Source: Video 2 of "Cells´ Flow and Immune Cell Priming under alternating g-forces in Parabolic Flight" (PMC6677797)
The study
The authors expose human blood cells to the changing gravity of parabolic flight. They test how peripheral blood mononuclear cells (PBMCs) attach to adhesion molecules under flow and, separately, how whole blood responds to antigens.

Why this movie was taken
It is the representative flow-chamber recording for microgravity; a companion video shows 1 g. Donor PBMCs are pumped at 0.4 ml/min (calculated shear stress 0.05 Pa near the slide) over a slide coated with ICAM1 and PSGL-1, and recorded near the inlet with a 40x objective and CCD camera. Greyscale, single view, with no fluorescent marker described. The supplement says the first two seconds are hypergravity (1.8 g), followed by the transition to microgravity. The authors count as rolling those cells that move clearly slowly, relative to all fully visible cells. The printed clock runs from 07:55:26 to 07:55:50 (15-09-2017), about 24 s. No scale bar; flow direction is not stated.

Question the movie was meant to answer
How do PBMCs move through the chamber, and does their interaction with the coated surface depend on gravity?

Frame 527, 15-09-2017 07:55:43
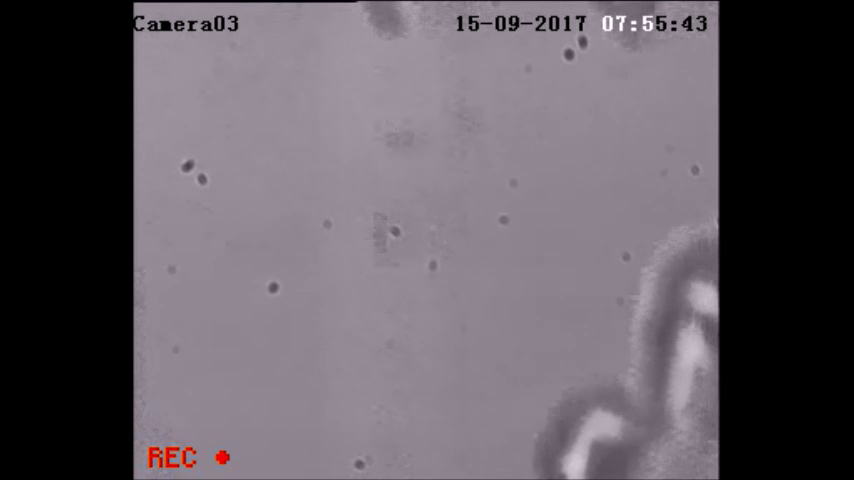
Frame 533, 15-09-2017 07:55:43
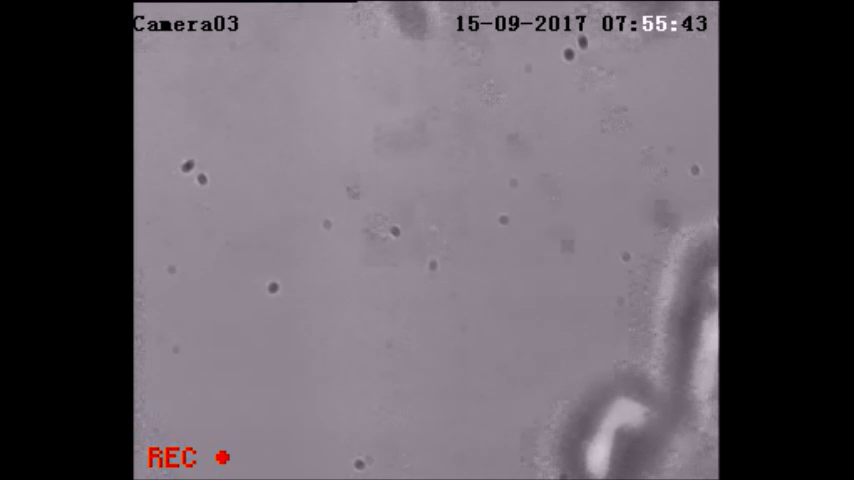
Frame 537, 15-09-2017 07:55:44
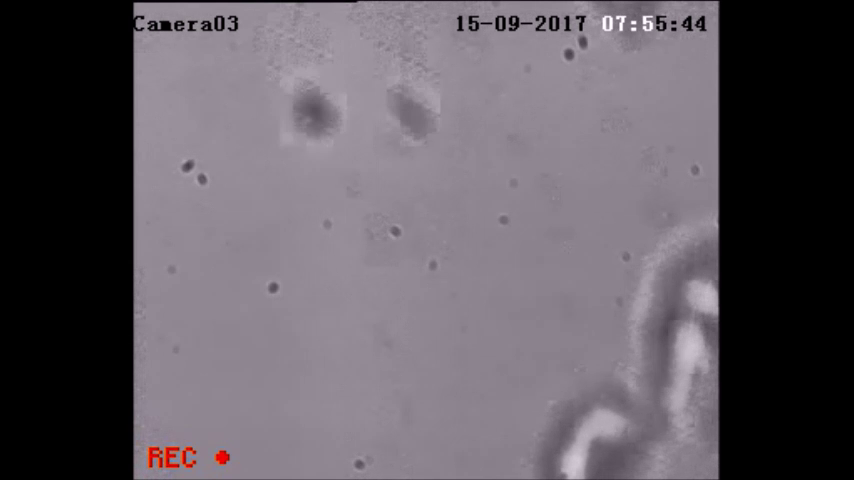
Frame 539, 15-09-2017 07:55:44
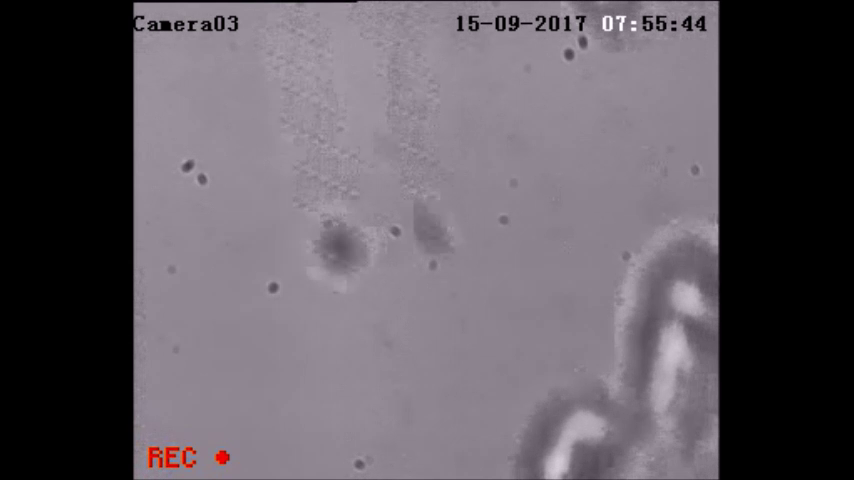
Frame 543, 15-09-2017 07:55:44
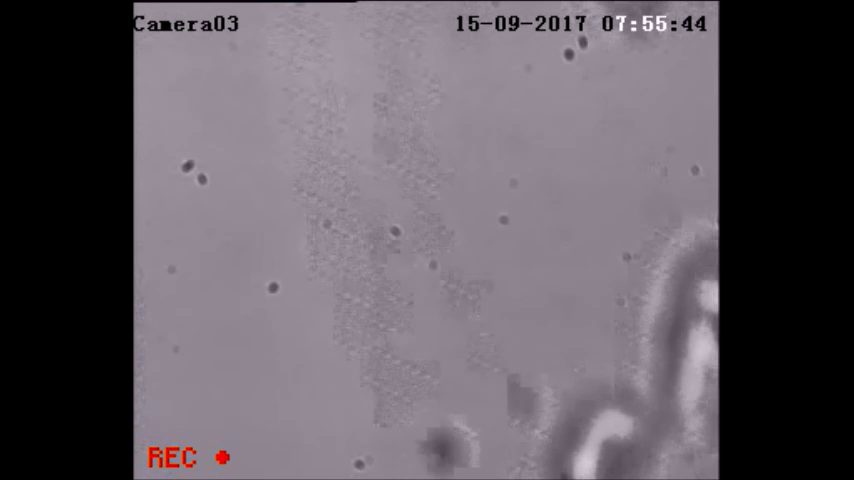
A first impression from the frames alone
A newly arrived body is held for about 1.5 s in reported microgravity, then released to nearly free speed. Seen: a dark body, probably a PBMC, appears at the upstream edge of a patch that was empty just before. It stays (frames 491, 512, 527, 532) while moving sideways exactly with the slide-fixed masses, then leaves by frame 537 and almost matches a free cell by frame 539. Nothing remains at the site. The supplement says no rolling was detectable in microgravity, but an arrest that is not rolling would fall outside the 'clearly slow' criterion. Known: LFA-1/ICAM1 can arrest leukocytes, and L-selectin/PSGL-1 bonds are short-lived. Inference: it could be a short adhesion, a tether to something just outside the view, or a cell or clump snagged on a deposit. Its fast recovery without a slow phase argues against rolling being resumed.

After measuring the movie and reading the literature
One object briefly held in weightless flow
In the weightless part of the movie one flowing object, probably a blood cell or small clump, shakes exactly with the slide for about one and a half seconds at the edge of the view, then leaves at ordinary flow speed; what held it cannot be told from this single, partly hidden event.

The cause of this event is not testable with the files at hand: there is no uncoated slide, no blocking antibody, no other parabola, and the upstream side of the body lies outside the view. What can be tested is whether a body really stopped.

It did, once: 1 of at least 17 bodies tracked in the microgravity part. The slide shakes by tens of pixels, so a body fixed to the chamber must shake with it. From frame 497 to 531 the sideways offset between body and deposit stayed at 41.4 +/- 0.8 px while both swung about 65 px. The same matcher run where no held body exists gives no correlation (0.12) and a scatter of 33 px. The along-flow agreement is poorer, r = 0.70, because the view edge cuts the body. In three frames it nearly vanishes; its visible area follows the slide's vertical position (r = 0.89), as expected if the edge hides it, but its identity through those gaps is inferred. The site was empty before 485 and after 537, so it arrived, stayed about 1.5 s and left.

The first reader's 'no slow phase' needs correcting. Two slow steps, about 0.13 s, come before it moves at 0.75-0.97 of a neighbour's speed. Sustained rolling is not seen. I had taken the fast recovery as a sign that it was held off the wall; that is weak, since one of three hyper-g tracks is also faster and 1 g cells span 7 to 55 px/frame.

In the 1 g movie none of 30 tracked bodies was held this way by the same test. One event against none says nothing about gravity.

A short integrin or selectin bond, a snag on debris, and non-specific sticking all remain open. The coating and the clean site favour a bond; the deposits, fibres and hidden upstream side favour a snag. Locking to the chamber does not say which wall, and the body may be a clump.

The paper plots rolling only, and I found no passage on arrests. Its scoring of fully visible cells could miss this one. Pauses followed by renewed motion are known from selectin-flow models, and sudden speed-up after tether breakage from neutrophils. What remains new is one such hold in a recording labelled microgravity: real, ordinary in kind, and of interest only if it repeats.

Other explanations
(b) Snag on debris or a thread, ~0.36. For: deposits and fibres on the slide; the upstream side is hidden throughout; fast recovery could mean it was held away from the wall. Against: no residue in the visible part of the site. The speed argument is weak: of three hyper-g tracks, two run at 15-16 px/frame but one at 22 or more, and 1 g bodies mostly run at 25-55, so a wall-contact speed is not established. (c) Non-specific sticking, or sticking to the opposite wall, ~0.19: locking shows attachment to the rigid chamber, not to which surface. The elongated shape (59/31 px at 535) could be a clump, but many free bodies look elongated. (d) Different bodies in turn, or a codec ghost, ~0.07: against it, constant offset, control in a check and onward travel; for it, three near-blank frames. (e) Already stuck and uncovered by slide drift: contradicted by the empty site at 455-485. (f) Released by a jolt or by the neighbour: not shown; larger jolts (519-521) were survived, and the neighbour was not in view at 535.

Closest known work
Nearest: PMC2787012 (opened, passages): simulation of selectin/PSGL-1 spheres in shear with discrete stop-and-go pauses. Same: pause then resumed motion. Different: simulated, no gravity change, known bond. PMC6677797 (opened, passages; source): same chamber, fewer rolling cells in microgravity, no arrests scored. PMC11791073 (opened, passages): same group, attached THP-1 cells on endothelium in partial gravity; no pause-and-release found in the passages. PMC4928115 (opened, passages): tether break gives a forward jump of rolling neutrophils, at 10 dyn/cm2. PMC8230032 (opened, passages): tether review. PMC4474963: not opened. Left as new: only that one such hold occurs in a recording labelled microgravity.

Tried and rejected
Withdrawn: using release speed of 'about three times hyper-g cells' as evidence for a snag, because one of only three hyper-g tracks is faster and the 1 g range is broad. Rejected: stuck object uncovered by drift; other candidates at 544-562 (edge of the deposit) and 640-676 (faint fixed smudge); early candidates 64-144 (left deposit). Uninformative: an 11-kept-frame window misses even the known event because of jolts. Not possible: micrometre scale, true source frame rate, which wall, the hidden upstream side, the timestamp of gravity change beyond the supplement's statement.

